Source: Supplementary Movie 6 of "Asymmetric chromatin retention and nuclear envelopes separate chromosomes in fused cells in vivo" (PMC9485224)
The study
The authors use a pulsed laser to fuse Drosophila neural stem cells (neuroblasts) with neighbouring, smaller differentiating ganglion mother cells (GMCs) in intact, dissected third-instar larval brains, and film how chromosomes from the two cells behave in division.

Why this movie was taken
It belongs to the test of whether centrosomes are needed for spindle formation. The brain is mutant for asl (asterless), so its neuroblasts lack functional centrosomes. The movie most likely shows the unfused mutant neuroblast that serves as comparison for fused mutant cells in the next movie; the available text does not state this explicitly, so a fused cell cannot be fully excluded. Cyan is His2A::GFP (histone, chromatin); white is cherry::Jupiter (microtubules). Neuroblasts are about twice the size of GMCs. Single panel, spinning disc confocal, live. The printed clock (h:mm:ss) runs from 0:01:00 to 0:38:00, apparently about 1 min per time point; some frames are repeated. Scale bar 5 µm.

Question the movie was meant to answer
How do the microtubules and chromosomes of a neuroblast without functional centrosomes behave over time?

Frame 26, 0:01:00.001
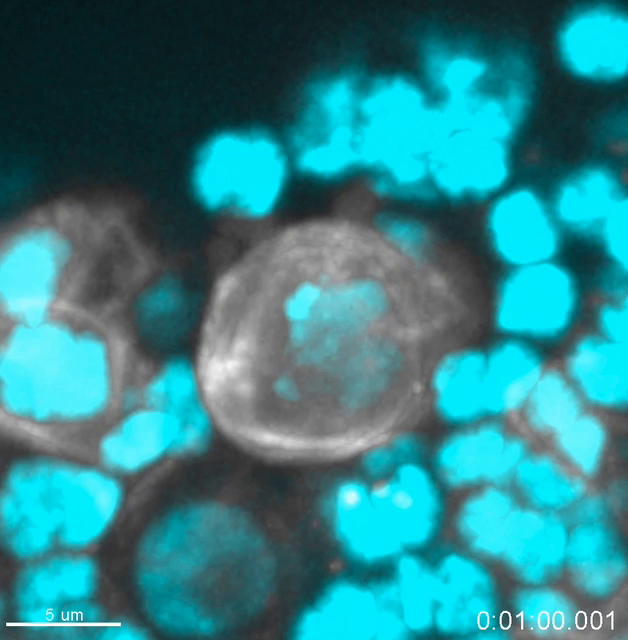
The large central cell is a neuroblast, about 11 µm across, in a brain without Asterless, a protein needed for centriole duplication and for building the pericentriolar material that nucleates microtubules. In a normal fly neuroblast, one active centrosome stays at the apical cortex through interphase, a second matures before mitosis, and the two asters help build and orient a spindle that divides the cell into a large neuroblast and a small GMC. The smaller nuclei packed around it, with dense, bright His2A, probably belong to GMCs and neurons. The movie probes whether chromatin and other non-centrosomal routes can organise a spindle here. In neuroblasts without Sas-4, another centriole protein, spindles do assemble from microtubules nucleated around chromatin, but mitosis lasts 30–40% longer (PMC4660220).

The neuroblast is now in interphase or early prophase. Its His2A signal is dim and patchy, with a brighter clump at the nuclear edge that is probably heterochromatin, and no individual chromosomes are resolved. Jupiter-labelled microtubules curve around the nucleus and along the cortex, and are largely excluded from the nuclear area, so the nuclear envelope is probably still a barrier. They thicken on one side without forming a clear focused aster, whereas the study's wild-type neuroblast carries a bright apical aster before mitosis. One image plane could still miss a weak one. The authors' title card labels this neuroblast unfused, so it serves as the comparison for fused mutant cells.

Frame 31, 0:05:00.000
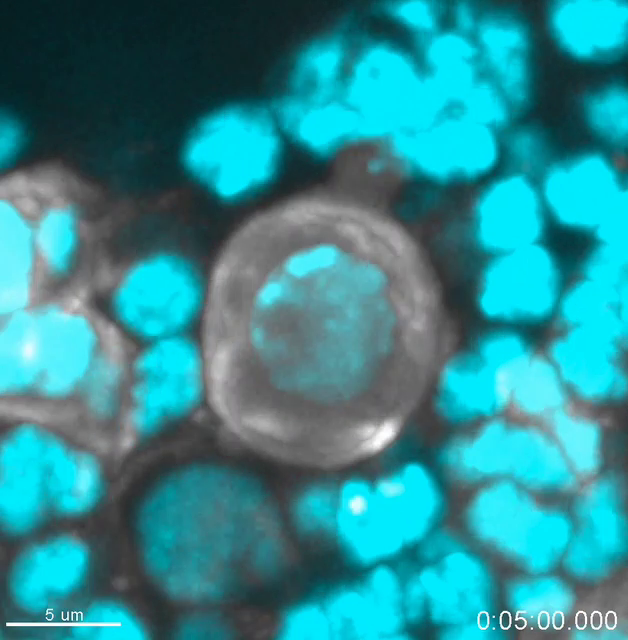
The neuroblast has not entered mitosis: its nucleus still excludes Jupiter-labelled microtubules, so the envelope is probably intact, and most of its His2A remains diffuse. The nucleus now shows as a rounder, more complete disc, with heterochromatin flattened against its edge as an elongated cap and a second, smaller patch beside it. This could be early condensation at the envelope, but neighbouring nuclei also come into and out of view, so a shift in focal plane may explain much of it. No separate chromosome threads are visible.

The microtubules remain in a shell beneath the cortex. The thickening on the left-hand flank fades over these four minutes, while a bright patch develops at the cell's lower edge. In a normal neuroblast the apical centrosome would hold a stable aster. Here neither thickening has become a clear one, which fits non-centrosomal bundles that rearrange or lie at different depths. The cell outline also looks rounder, possibly early mitotic rounding, though the same focal change could produce it.

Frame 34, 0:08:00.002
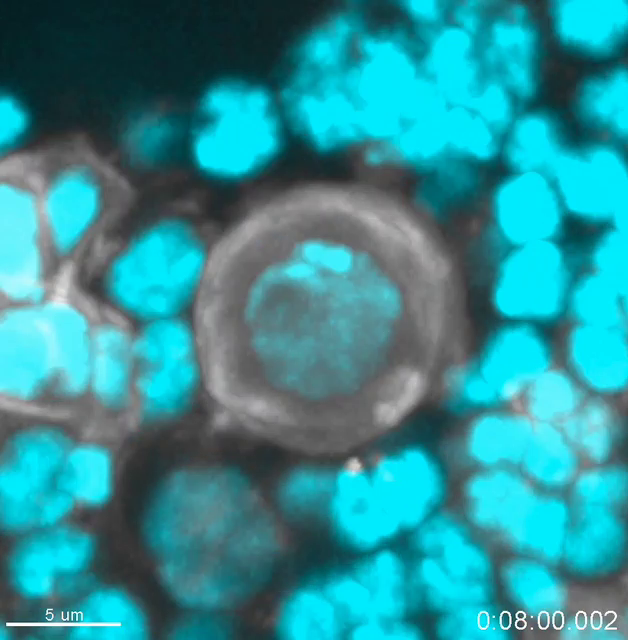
The neuroblast remains before nuclear envelope breakdown: its microtubules still skirt the nucleus, and most of its His2A is diffuse. The chromatin looks slightly more mottled, possibly early condensation, but there are no distinct chromosome threads. The bright clumps, probably heterochromatin, stay at the same nuclear edge as they shift and merge in view, which suggests they are held at the envelope.

The Jupiter-rich patch lasts the whole interval but broadens and dims along the lower right flank. It outlives a momentary fluctuation, yet still sends out no clear radial array. It is probably a cortical bundle, though a weak organising site cannot be excluded.

The cell's outline evens out to a near-circle about 11.6 µm across, which supports rounding, with some contribution from focal change. Smooth knobs of diffuse Jupiter signal, without His2A or bundles, appear against its upper margin and are gone by 8 min. These may be short-lived blebs from a contractile cortex, or parts of neighbouring cells crossing the plane.

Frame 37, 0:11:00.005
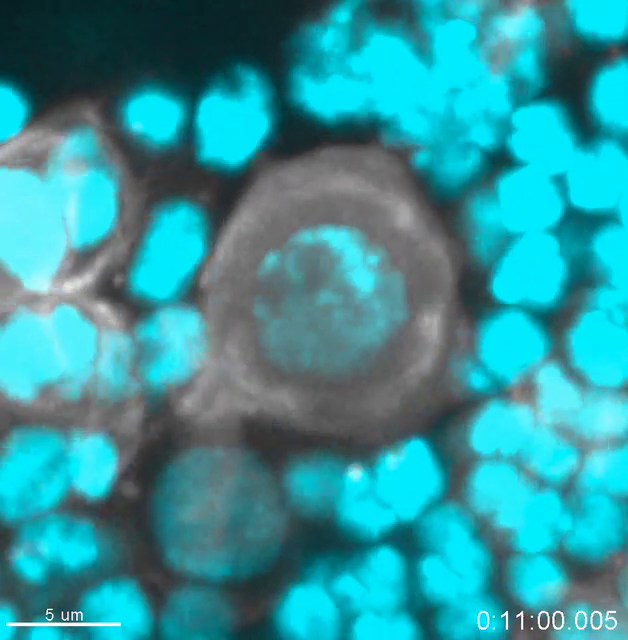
The neuroblast is still before nuclear envelope breakdown, but its chromatin is becoming coarser. Jupiter-labelled microtubules still stop outside the nucleus, while the compact His2A cap gives way to a broken arc of clumps along the same edge, with granules and short strands reaching inward by 10 to 11 min. This fits early prophase condensation, although surrounding nuclei also change in size and brightness, so a new focal plane probably contributes. A His2A-poor hollow beside the clumps is probably the nucleolus; if so, it has not yet disassembled.

The microtubule shell loosens from a crisp ring into a broader, hazier band. The lower-right patch weakens and a smaller one shows further up that flank, so it does not mature into an aster. At the lower left, the outline draws into a Jupiter-rich corner beside neighbouring cells, perhaps a contact or another cell's microtubules. With the upper margin also bulging, the cell is now less circular, which weakens my earlier reading of steady mitotic rounding.

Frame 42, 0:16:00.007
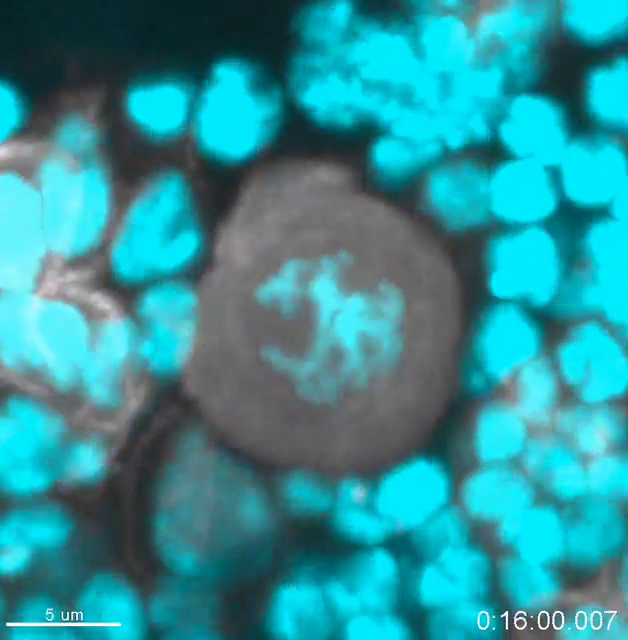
The neuroblast has committed to mitosis: its chromatin condenses and its interphase microtubules disassemble. His2A coarsens into streaks by 13 min and thick, tangled strands by 14 to 15 min. By 16 min these form an irregular open mass with chromatin-free gaps, probably late prophase or prometaphase, and the progression is too consistent to be only a focal change. The clump at the nuclear edge merges into this mass as the smooth nuclear outline is lost.

The Jupiter-labelled shell is still visible at 12 min, fades by 13 and is replaced by almost uniform haze from 14 min, probably free Jupiter as bundles depolymerise. The haze now almost matches between the chromosomes, so the envelope may be breaking down, but the boundary is indistinct. In normal neuroblasts two bright asters would flank the nucleus by now; none is visible here, and no spindle fibres yet either. The cell widens to about 12 µm and its lower-left corner recedes, reviving mitotic rounding, though a lobe persists at its upper margin.

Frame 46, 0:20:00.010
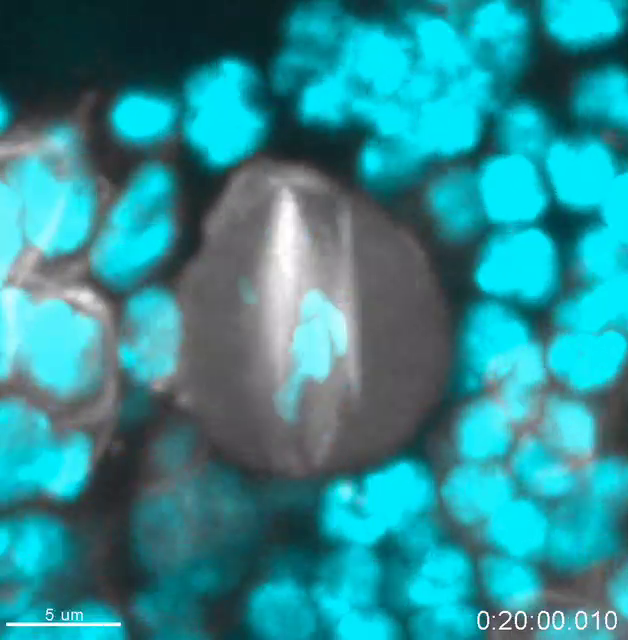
The neuroblast builds a spindle without visible asters, and it does so abruptly. At 17 to 18 min its chromosomes shorten into discrete rods and gather into a star-shaped cluster in an almost fibre-free cytoplasm. The first sign of fibres is a faint Jupiter streak at 18 min, lying between the chromosomes and the cortex, nearly 2 µm from the nearest chromatin in this plane. By 19 min Jupiter-rich bundles lie along both flanks of the chromosomes, and by 20 min they are longer, thicker and nearly parallel. Such close microtubule access means the nuclear envelope barrier has gone.

Most bundles appear beside chromatin rather than growing in from two asters. This fits chromatin-driven nucleation (Ran-GTP), amplified by augmin and aligned by motors and crosslinkers, though the movie cannot separate these routes. The early streak shows that not every fibre is seen to start at a chromosome, although chromatin out of plane could be closer. The thickest bundle tapers near the cortex while a thinner one runs alongside without joining it, so that pole looks incompletely focused; fainter fibres converge at the opposite end, where the streak had been.

The chromosomes lie in an off-centre mass stretched along the spindle, not in a metaphase plate. A small His2A speck outside the main bundle may be a tiny fourth chromosome or one mostly out of plane.

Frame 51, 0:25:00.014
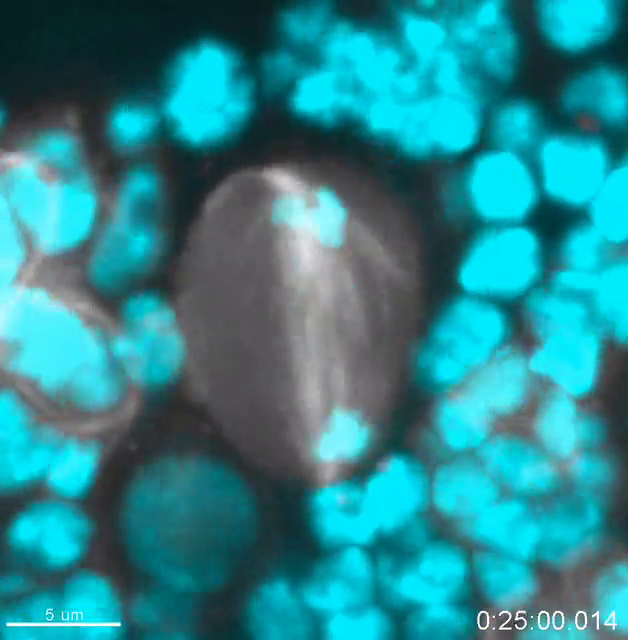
The neuroblast completes a bipolar spindle without centrosomes, aligns its chromosomes and separates them. From 21 to 22 min the parallel bundles broaden into a spindle tapering at both ends, so the poor pole focus was transient. Minus-end motors and crosslinkers (dynein, Ncd, Mud/NuMA) probably gather the fibres. The spindle is not held firmly: it lies nearer one flank of the cell, tilts by about 10° between 20 and 21 min, and swings back by about 14° by 25 min. Lack of astral anchorage probably contributes, since centrosome-less sas-4 mutants show severe orientation defects (PMC4660220).

An outlying chromosome mass joins the rest, forming an irregular plate across the spindle by 22 to 23 min. The small speck is still separate at 21 min, sits near the plate at 22 min and is no longer distinct at 23 min, so it has probably congressed.

At 24 min the plate breaks into strands along the fibres, probably anaphase onset as cohesin is cleaved. One minute later two His2A masses lie about 10 µm apart near opposite poles, with no obvious bridge or laggard in this plane. Kinetochore fibre shortening and spindle elongation probably both contribute. Jupiter-labelled fibres remain between the masses, probably the forming central spindle, and a few splay from one pole toward the cortex. The cell narrows and becomes oval, but no furrow is visible yet.

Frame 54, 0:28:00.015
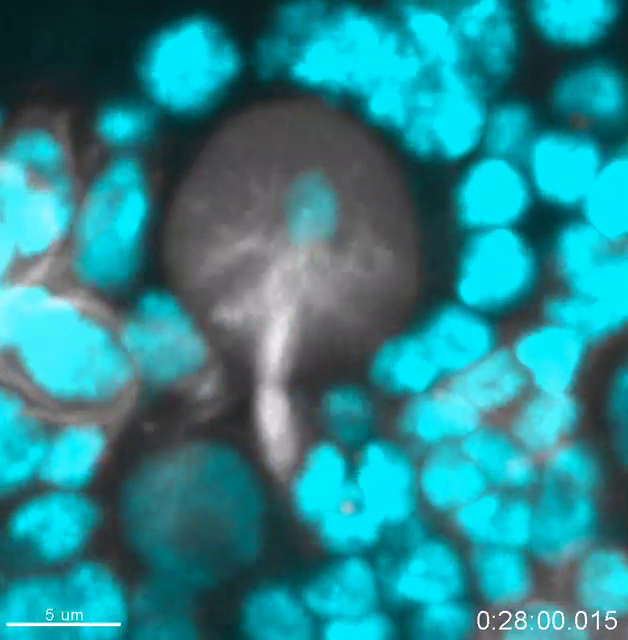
The neuroblast now divides asymmetrically, despite lacking functional centrosomes. By 26 min a large round lobe tapers abruptly into a neck about 3 µm wide, with a His2A mass at its far end. The two masses lie about 12.5 µm apart, up from 10, so the spindle is still elongating. The large lobe also swells outward by about 2.5 µm, and the small cortical lobe at that pole is gone by 26 min. This resembles normal neuroblasts, whose apical cortex expands after myosin clears at anaphase (PMC5680339) and loses its membrane protrusions as it does so (PMC10331462). Cortical polarity and the central spindle probably position the furrow off-centre; neither polarity proteins nor myosin are labelled.

The ring appears to compact the spindle midzone into one bright bundle by 27 min, with a narrow waist at 28 min, probably the forming midbody. Microtubules fan from the bundle's neuroblast side into the cytoplasm, a telophase array without an obvious aster. The retained chromatin rounds by 27 min and lies farther from the polar cortex, mainly because the cortex moves away from it. It dims sharply at 28 min, through early decondensation or because it is leaving the image plane.

The daughter's compact chromatin stays at the far end of the bundle and by 28 min abuts a cluster of bright nuclei, where it forms a new lobe on the near side. Its size and abscission cannot yet be judged.

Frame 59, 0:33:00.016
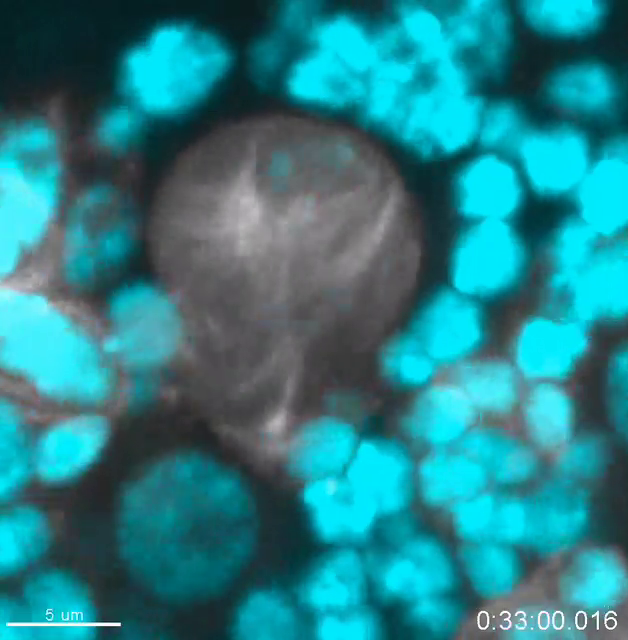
The neuroblast exits mitosis and reorganises its telophase microtubules. The fan becomes a bright transverse band on the nucleus's division-site side by 30 min. By 33 min this has become a brighter cluster on one flank and a bundle on the other, cupping a Jupiter-poor area. The cluster looks somewhat aster-like, but it is broad and forms from spindle remnants, so residual minus-end clustering seems likelier than a centrosome. In the study's wild-type neuroblast, telophase fibres instead arch over the apical side of the nucleus from an aster there.

The neuroblast's chromatin fades almost completely from 28 to 31 min, and at 33 min returns as a pale, speckled patch about 4 µm wide beside the polar cortex. Decondensation alone would not remove nearly all the His2A signal, so the nucleus is probably mostly outside the plane, and its size and position are uncertain. The Jupiter-poor area around the patch suggests that the envelope barrier is re-forming.

The daughter's chromatin can still be followed at the far end of the bundle. It separates from the neighbouring cluster and rounds into a nucleus about 3 µm across by 31 to 32 min, which fits a newly formed GMC.

The intercellular bundle shortens from about 7 to 2 µm and dims, consistent with midbody maturation and microtubule disassembly. Cytoplasm broadens around it, through cell relaxation, a focal change or possibly furrow regression; abscission remains unresolved.

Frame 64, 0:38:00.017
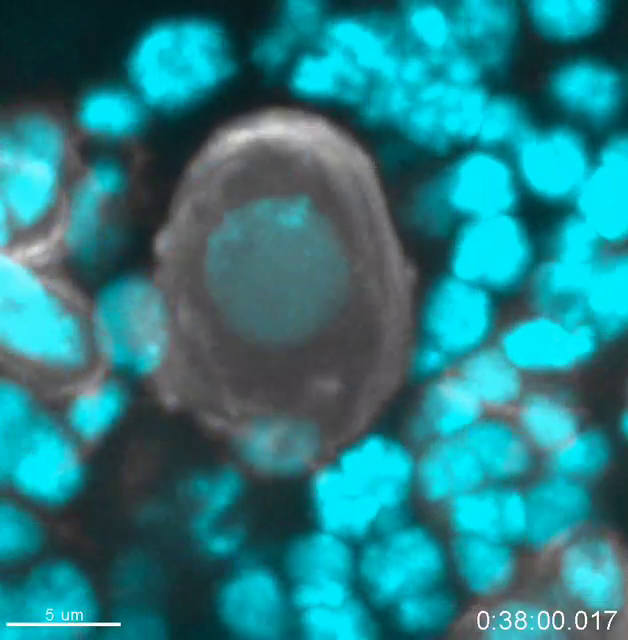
The neuroblast completes its return to interphase. Its nucleus comes back fully into the image plane at 34 min as a smooth His2A disc about 5 µm wide, grows to about 6 µm and excludes Jupiter. From 34 to 38 min it moves about 2 µm from the former spindle pole toward the cell centre. Brighter chromatin stays on the pole-facing edge, probably centromeric heterochromatin keeping its anaphase (Rabl) orientation.

The aster-like cluster is gone by 34 min, replaced by a cortical shell thickest opposite the division site. A focal jump contributes, but this broad cap supports non-centrosomal organisation rather than a stable apical aster.

The intercellular bundle shrinks to a spot that lasts until about 36 min, as the tapered end broadens and leaves an oval outline about 15 µm long. The small nucleus overlapping that end is the one followed from the far end of the bundle, so it is most likely the daughter's. By 37 to 38 min it lies against a Jupiter-labelled line at the neuroblast's margin, which favours a separate GMC pressed against its sibling over a binucleate cell. Without a membrane marker, abscission and furrow regression remain unresolved.

A neighbouring large cell, probably another neuroblast, enters mitosis: its chromatin forms threads by 34 min, then clumps as the nuclear outline disappears. It shows almost no Jupiter, so its spindle cannot be assessed.

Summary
Without visible asters, the neuroblast built a spindle around its chromosomes, divided unequally and returned to interphase. Until about 12 min, Jupiter-labelled microtubules formed a shifting cortical shell that stayed out of the nucleus. From 13 to 16 min, chromatin condensed while the shell gave way to haze, probably as microtubules depolymerised and the nuclear envelope failed. At 17–18 min the chromosomes clustered in almost fibre-free cytoplasm, with one faint streak at 18 min. By 19–20 min thick bundles flanked them, and by 21–22 min the bundles had tapered into two poles of a spindle that tilted before swinging back. Chromatin-dependent nucleation, augmin amplification and minus-end clustering probably did this, but none was tested here. The chromosomes formed an irregular plate by 22–23 min, separated from 24 min, and reached opposite ends by 25 min. An off-centre furrow was evident at 26 min, and the midzone compacted into a bundle by 27–28 min. The daughter's chromatin rounded into a small nucleus by 31–32 min; the neuroblast's nucleus, mostly out of plane at 30–33 min, was interphase-like from 34 min, when a cortical microtubule shell had returned. Abscission was not resolved.

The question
The movie answers clearly for this cell, which the authors label unfused, in the visible plane. Microtubules first form a cortical shell without a stable aster (1–12 min), largely disappear (14–17 min), then reappear as one faint streak (18 min) and uneven bundles along the chromosomes (19–20 min) that become bipolar (21–23 min). Chromosomes condense, align imperfectly and separate into two masses without a visible bridge or laggard (24–25 min). Division is unequal (26–28 min), so functional centrosomes appear dispensable for these steps. The study's wild-type neuroblast differs mainly in its bright apical aster before mitosis, and in telophase fibres that arch over the apical side of the nucleus. The answer is partial for mechanism, segregation accuracy and final separation: it is one cell in one plane, without centrosome or nucleation markers.

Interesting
1. Bright chromatin faces the same side before mitosis (8 min) and after (38 min), away from the daughter. The wild-type neuroblast shows a similar arrangement, there facing the apical aster. Centromere-linked heterochromatin may keep nuclear orientation, and perhaps division axis, without that aster. Moderate confidence in the observation, low in axis memory. Follow labelled centromeres and aPKC or Bazooka through successive divisions, and compare with wild type.

2. Several minutes of near-absent fibres precede abrupt bundle growth, yet anaphase follows the first visible fibres by about five to six minutes. In the wild-type movie, fibres reach the chromosomes about five and a half minutes before anaphase, so this cell shows no obvious checkpoint delay, although centrosome-less sas-4 neuroblasts on average spend 30–40% longer in mitosis (PMC4660220). Nucleation may wait for envelope breakdown, then rapidly satisfy the checkpoint. Moderate confidence, since it is one cell of each kind and fibres may lie out of plane. Image EB1, an envelope marker and Mad2 in volumes, then deplete augmin or perturb Ran.

3. The neck broadens as the intercellular bundle fades (33–38 min), while the nucleus followed from the bundle's far end comes to lie against the neuroblast's margin. A Jupiter-labelled line between them favours a separate daughter, but furrow regression into a binucleate cell is not excluded. Low to moderate confidence. Use membrane and septin markers, photoactivate cytoplasmic GFP to test continuity, and film the next mitosis.

